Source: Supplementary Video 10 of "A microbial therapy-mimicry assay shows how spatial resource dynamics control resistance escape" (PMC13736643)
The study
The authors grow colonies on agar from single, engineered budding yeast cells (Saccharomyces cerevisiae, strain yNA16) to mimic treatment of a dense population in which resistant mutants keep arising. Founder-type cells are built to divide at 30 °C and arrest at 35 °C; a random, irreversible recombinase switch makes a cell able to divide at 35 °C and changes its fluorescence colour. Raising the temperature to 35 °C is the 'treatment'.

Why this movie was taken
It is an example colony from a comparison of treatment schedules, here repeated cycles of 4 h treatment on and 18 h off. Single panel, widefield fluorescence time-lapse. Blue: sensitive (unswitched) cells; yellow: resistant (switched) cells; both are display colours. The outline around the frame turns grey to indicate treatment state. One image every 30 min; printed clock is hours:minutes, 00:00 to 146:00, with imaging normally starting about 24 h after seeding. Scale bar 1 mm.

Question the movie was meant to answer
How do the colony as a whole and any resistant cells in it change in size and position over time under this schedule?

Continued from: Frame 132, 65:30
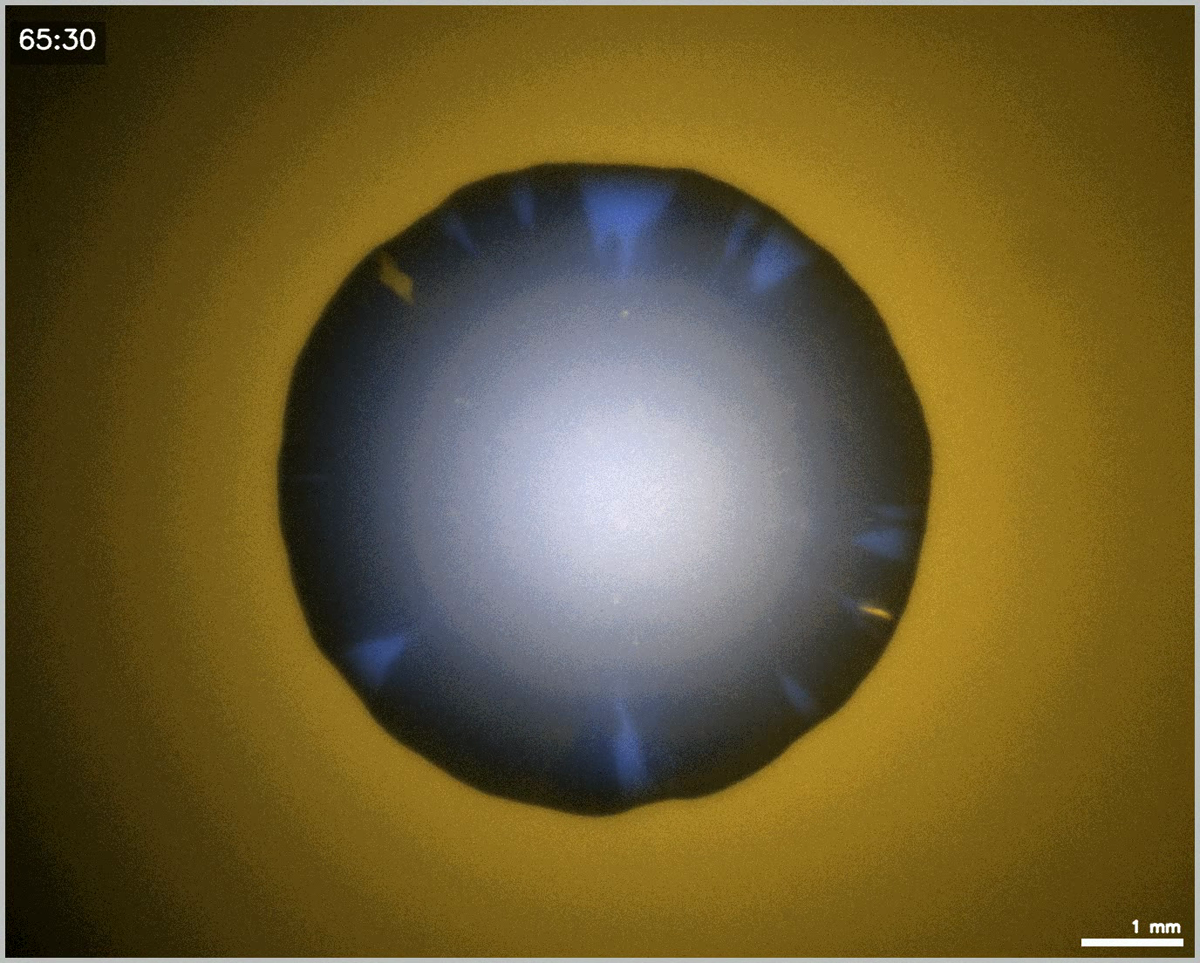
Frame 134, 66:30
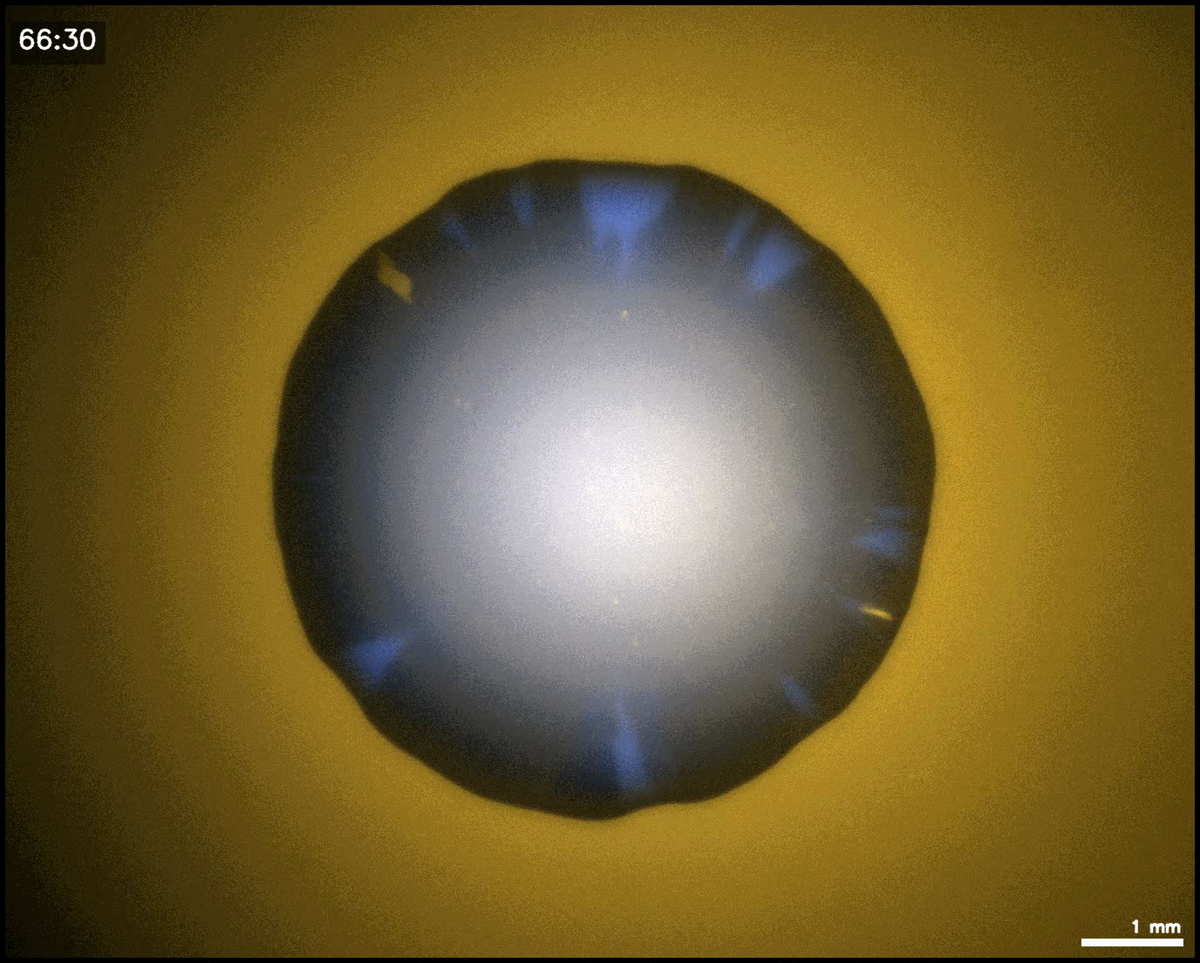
The sensitive front has divided through the whole third pulse without visible slowing: 30 °C has just returned, and the rim advanced about 0.04 mm in this hour, bringing the colony to nearly 6.5 mm across. As after the earlier pulses, any arrest caused by the warm hours should show only later, during the permissive phase.

The two resistant clones barely change. They stay narrow, with tips just behind the rim, and gain no visible ground, as expected while their sensitive neighbours still divide and compete for the same nutrients and edge space. The bright sensitive lineages also keep their shapes.

The diffuse resistant-channel signal rises again across the interior, but condensation at 66:00 disturbed the light, so its size is unreliable. Small points behind the front stand out a little more in this channel. They could be switched cells trapped where growth is limited, or autofluorescent dead cells; none is expanding visibly.

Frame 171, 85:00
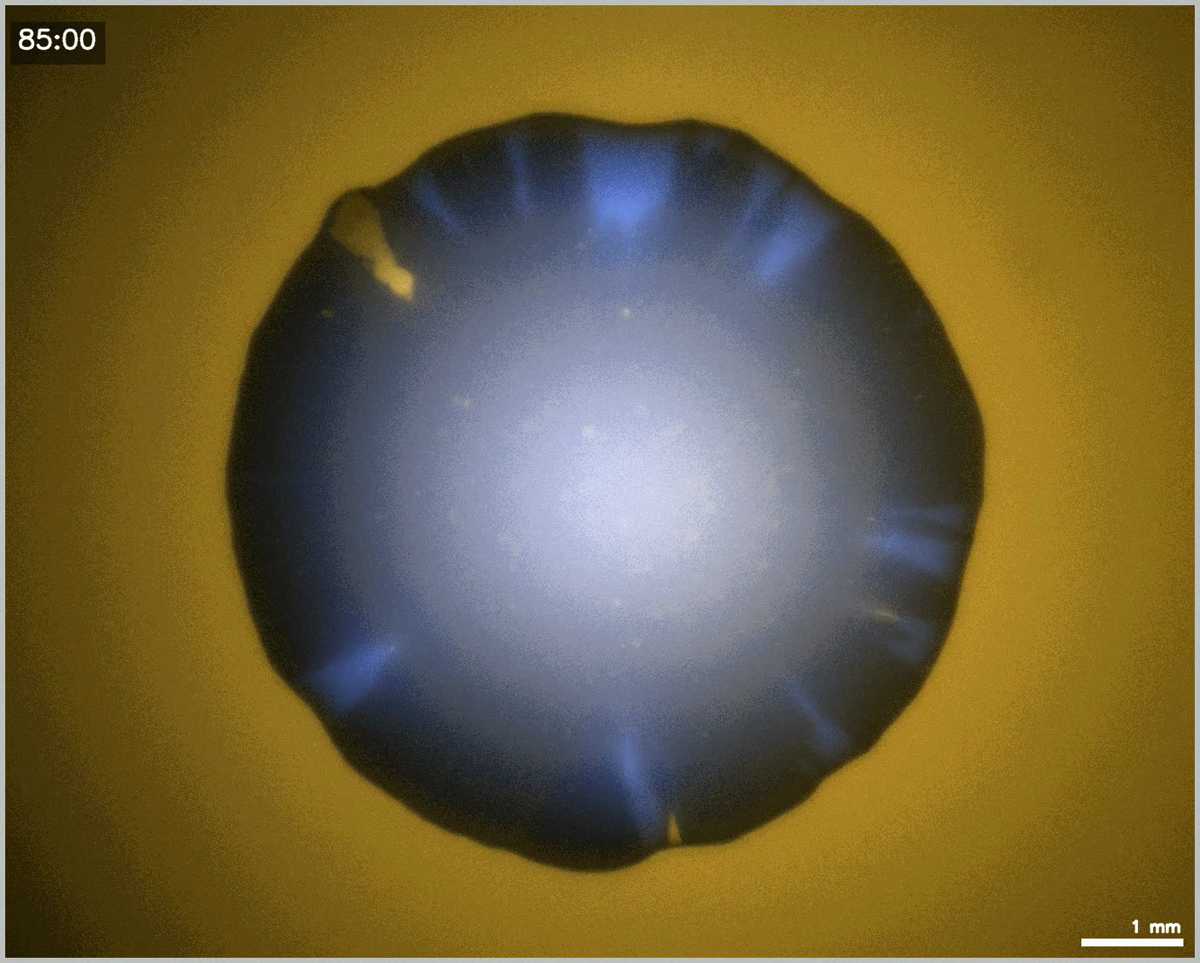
The sensitive front has paid the delayed cost of the third pulse, and one resistant clone has used that lag to escape. The radial advance fell from about 0.04 mm per hour to about 0.025 by 69:00, stayed at 0.02–0.025 until nearly 80:00, then climbed to about 0.035, taking the colony to 7.4 mm. As after the second pulse, slowing began within about two hours of the return to 30 °C, and the front never stopped.

Near the upper-left rim, the resistant clone reached the edge and by 76:00 was bulging ahead of it, then fanned outward. The rim over it was level with its neighbours at 66:30 and now leads by about 0.12 mm, probably because its cells kept dividing at full pace while neighbours were partly arrested. Its rear stayed put.

The lower-right clone lost: its streak stayed in place and dimmed while the rim moved past, and a bright sensitive lineage now lies ahead of it. A third clone appeared at the lower rim around 76:00 and is widening. Access to the edge, not resistance alone, thus decides success.

The central resistant-channel glow fell by 69:30, supporting a reversible temperature effect. The fourth pulse has just begun.

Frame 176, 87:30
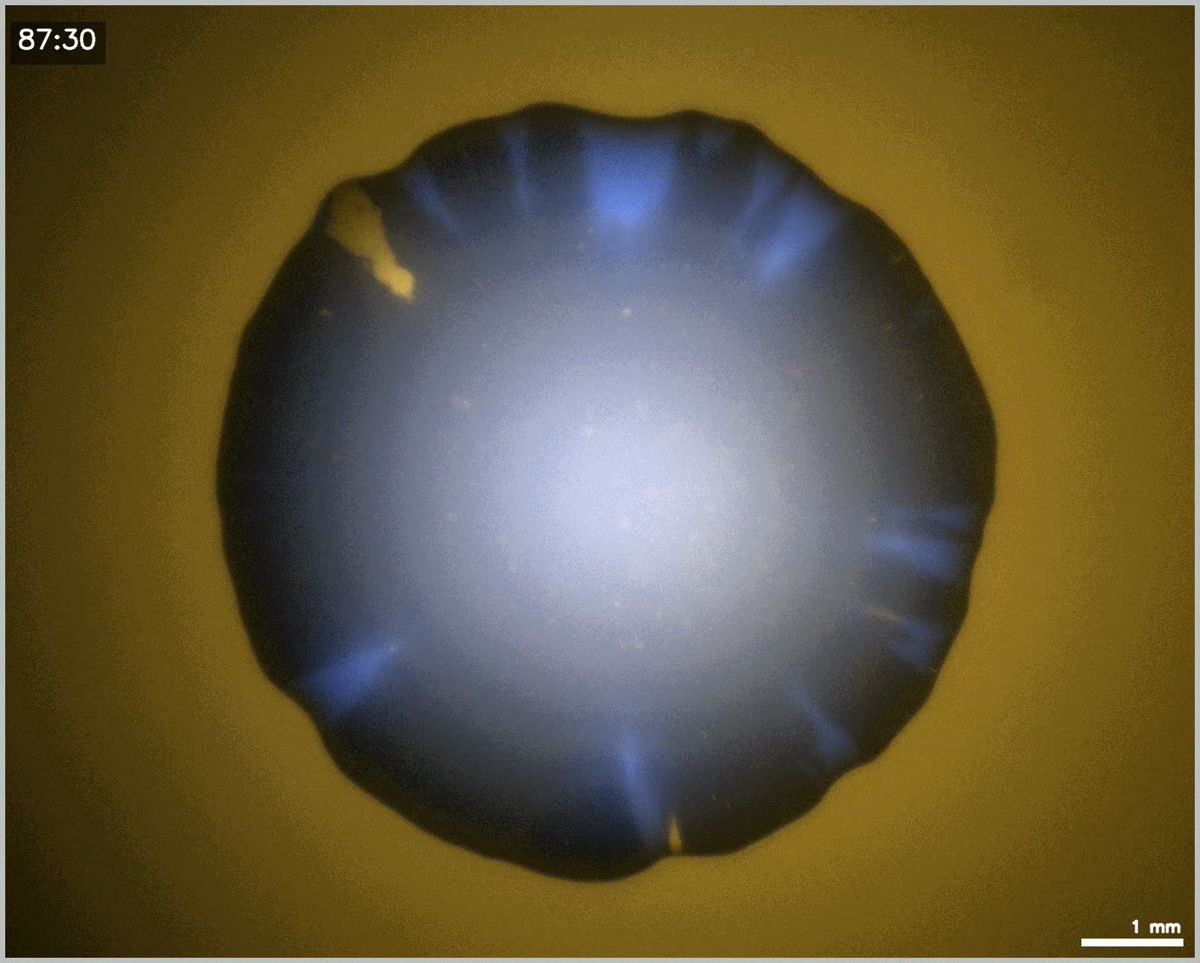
The sensitive front keeps dividing through the fourth pulse, now about three and a half hours old. The colony widens from 7.4 to 7.6 mm, with the radius advancing about 0.04 mm per hour and no visible slowing, as in the earlier pulses.

The upper-left resistant clone therefore has little advantage for now. Its tip moves out roughly with the rim, its fan barely widens, and its rear stays fixed. The lower clone lengthens slightly but stays narrow in a small notch, so its sensitive neighbours are keeping up or leading. Two more small clones carrying the switched reporter become visible, one just behind the upper-right rim by 86:00 and a very thin one at the lower-right rim by about 87:00; both probably switched some time earlier.

Several bright sensitive lineages end at shallow indentations, with dimmer cells bulging on either side, and they are losing ground now, while their neighbours divide fast. They may therefore divide slightly more slowly at full growth and dilute their reporter less, even if they are held back less during the lags.

The central resistant-channel glow fluctuates while the agar background dims, so the resistant clones' sharper contrast need not mean more reporter.

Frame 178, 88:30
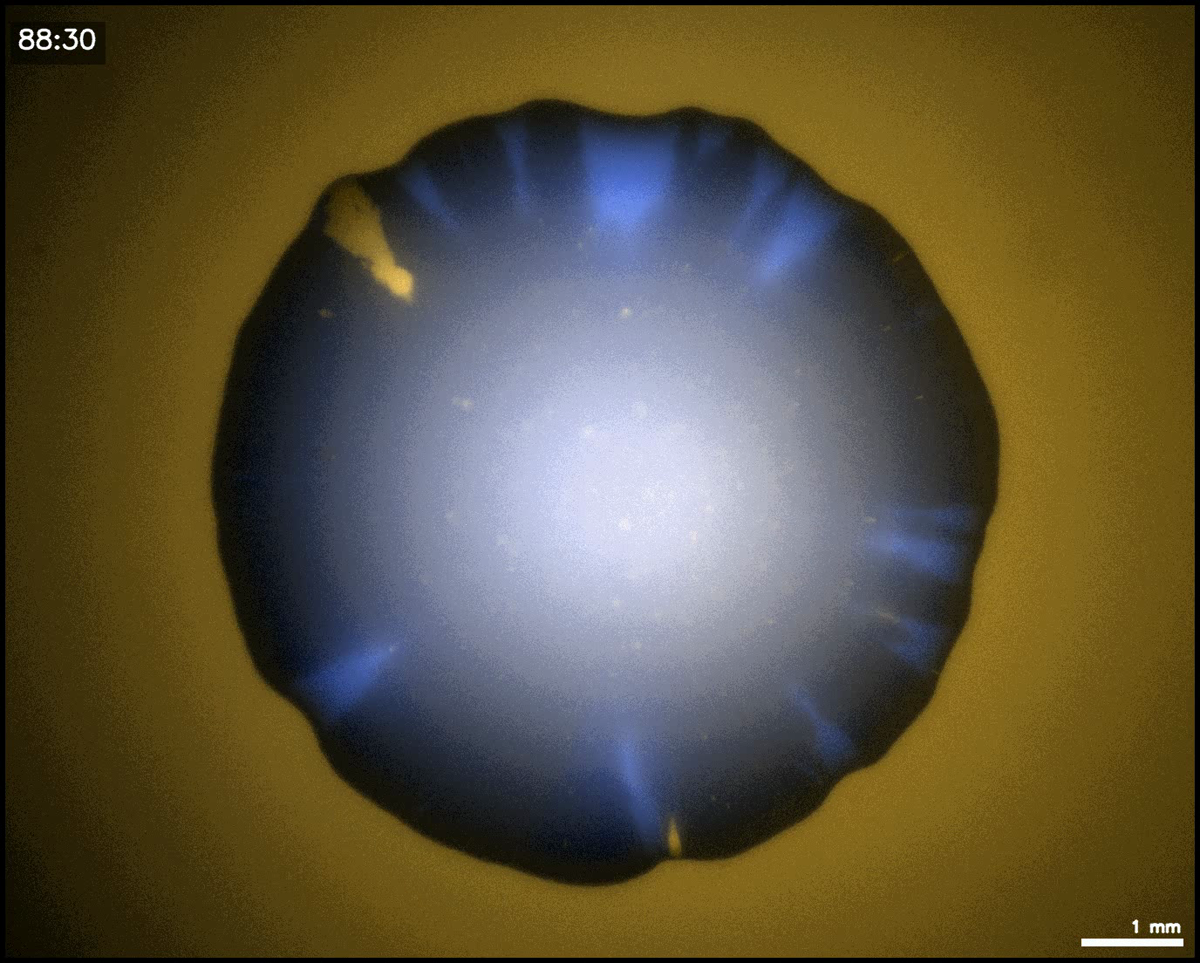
The sensitive front has divided through the whole fourth pulse. 30 °C has just returned, and the rim advanced about 0.04 mm in the hour, bringing the colony to nearly 7.7 mm across. Four pulses have now ended with little visible slowing at the rim, so a 4 h exposure probably ends before most edge cells have lost their division function. If the earlier cycles repeat, their arrest should show within the coming permissive hours, and that lag is when resistant cells can gain.

No resistant clone gains visibly on its neighbours. The upper-left one still tips a bulge at the rim and has not widened, while the lower one stays a narrow sliver in its notch, with sensitive cells ahead on both sides. The two new clones, at the upper-right and lower-right rims, are still only thin streaks. The indentations ahead of the bright sensitive lineages have deepened slightly over the pulse.

Condensation at 88:00 briefly distorted the interior signal. The centre remains slightly brighter in both channels afterwards, too small and diffuse a change to indicate spreading switched cells.

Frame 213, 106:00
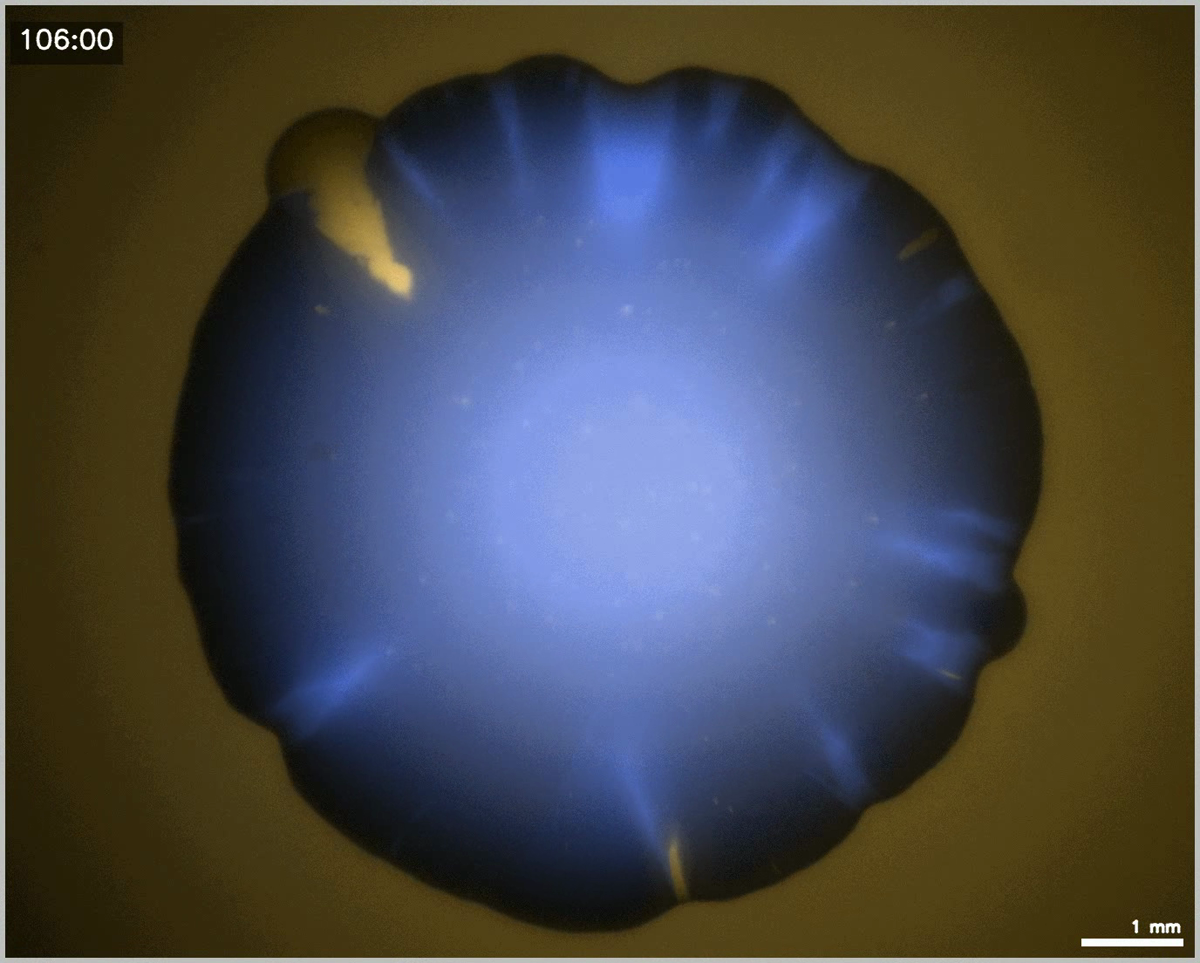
The sensitive front has paid the delayed cost of the fourth pulse, and the upper-left resistant clone has used that lag to break out. The average radial advance fell from about 0.04 to 0.02 mm per hour by 91:30 and stayed there until about 100:00, then recovered past 0.03, taking the colony to 8.5 mm. The resistant tip gained about 0.7 mm against 0.41 for the average rim, and the clone now forms a rounded lobe about 1.4 mm wide between its flanking notches. Its newest edge carries little reporter, probably because that layer is thin and its fluorophore immature.

A second knob emerged on the right flank from about 92:00. It carries about as much sensitive reporter as the rest of the rim at the same depth and no visible switched reporter, so it is probably a sensitive lineage that recovers faster. The lower resistant clone lengthens but stays narrow in its notch. The upper-right clone lengthens just behind the rim, and the thin lower-right clone now lies behind the rim beside the notch below the knob.

Notches ahead of bright sensitive lineages have deepened, supporting slower division there. Central resistant-channel glow has faded again; the fifth pulse has just begun.

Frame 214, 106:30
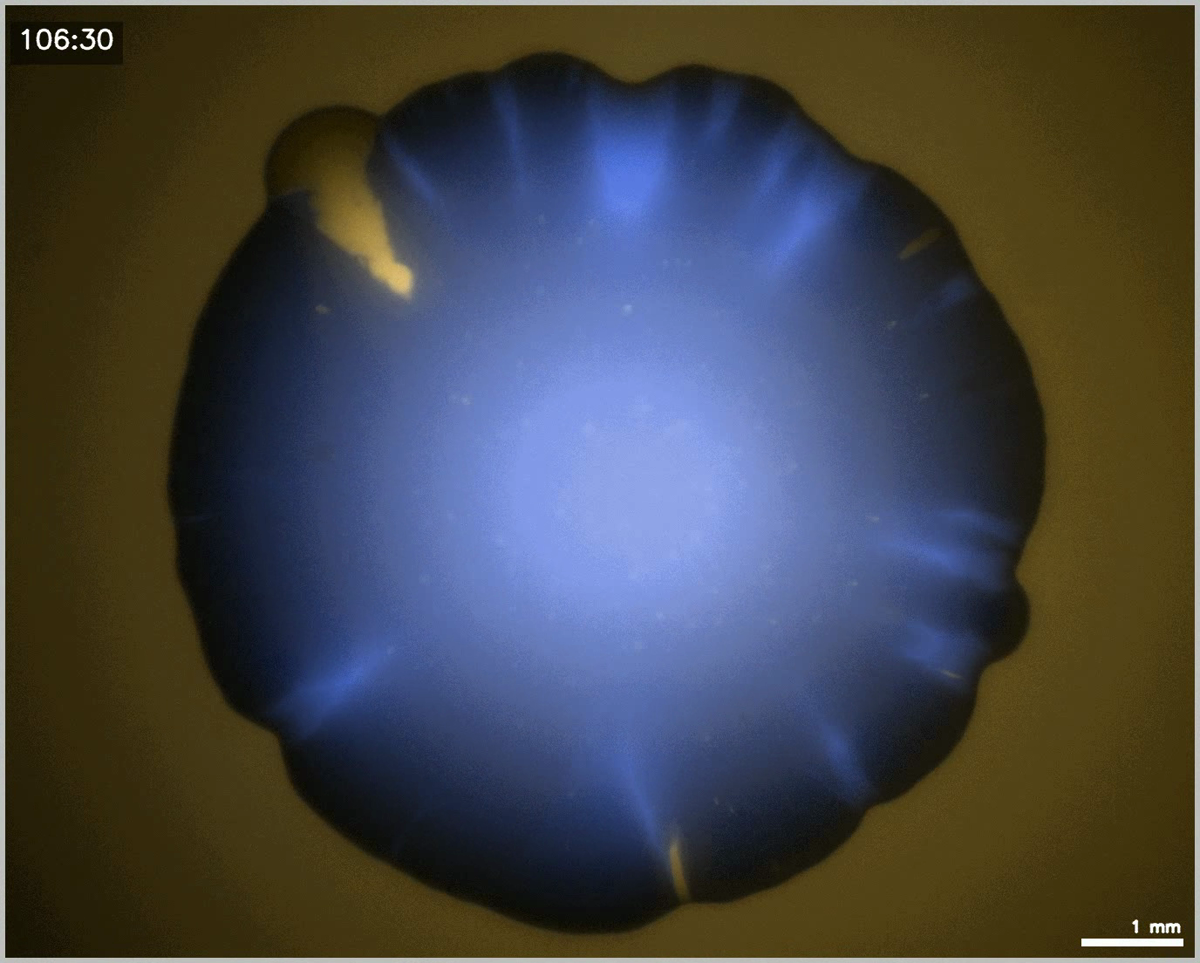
The sensitive front shows no response yet to the fifth pulse, now about half an hour to an hour old. The rim creeps outward by roughly 0.02 mm, in line with its recent 0.03–0.04 mm per hour, so edge cells are still dividing on the division function they built at 30 °C. Half an hour is probably less than one division on agar, so little rearrangement is possible.

The upper-left resistant lobe advances about 0.02 mm, like the rim itself, so it shows no new advantage, and its bright rear stays fixed. The lower resistant clone remains a sliver in its notch, and the right-flank knob keeps its shape, still with a sensitive-type signal behind a dim edge.

The centre's pale resistant-channel tint shifts slightly and its small points soften. That is more likely optical, perhaps early condensation on warming, than any change in the cells, and no switched clone is expanding there.

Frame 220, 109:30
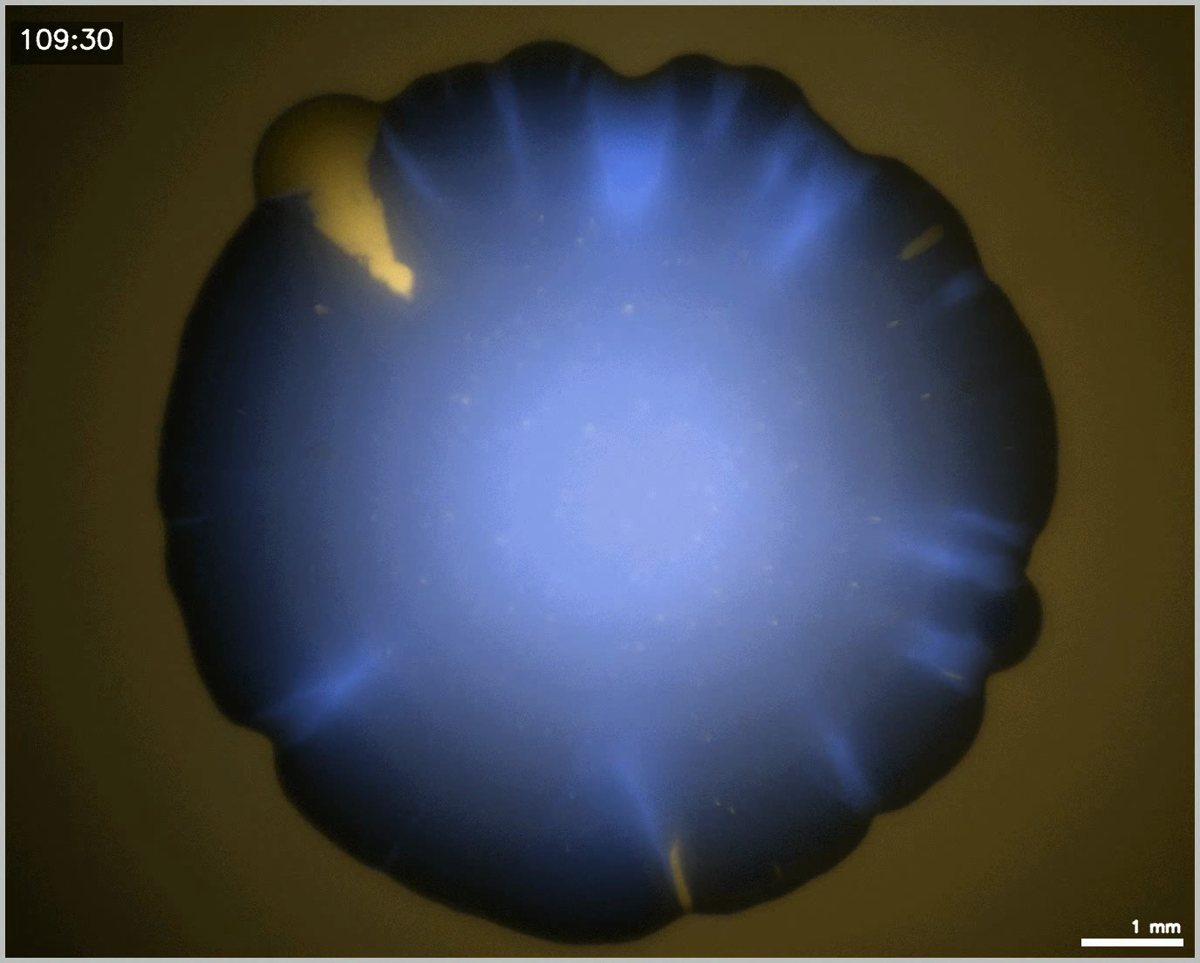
The sensitive front is still dividing three to four hours into the fifth pulse. The rim has advanced about 0.12 mm, or 0.04 mm per hour, without visible slowing, widening the colony from 8.6 to 8.8 mm. This again fits edge cells drawing on division function made at 30 °C, with arrest expected only later.

The upper-left resistant lobe therefore has little advantage yet. Its tip moves out only about as far as the average rim, but the lobe broadens slightly as it pushes past the flanking sensitive cells. Its previously dim outer part now shows more switched reporter against a dimmer agar background, consistent with thickening and fluorophore maturation.

The right-flank knob keeps pace with the rim. Its edge is dim, as it is all round the colony, and behind it the sensitive reporter rises as it does elsewhere, so a sensitive identity remains likelier. The lower resistant clone lengthens within its notch and stays narrow. The upper-right clone stands out more clearly but barely extends as the rim moves on, so it risks being left behind.

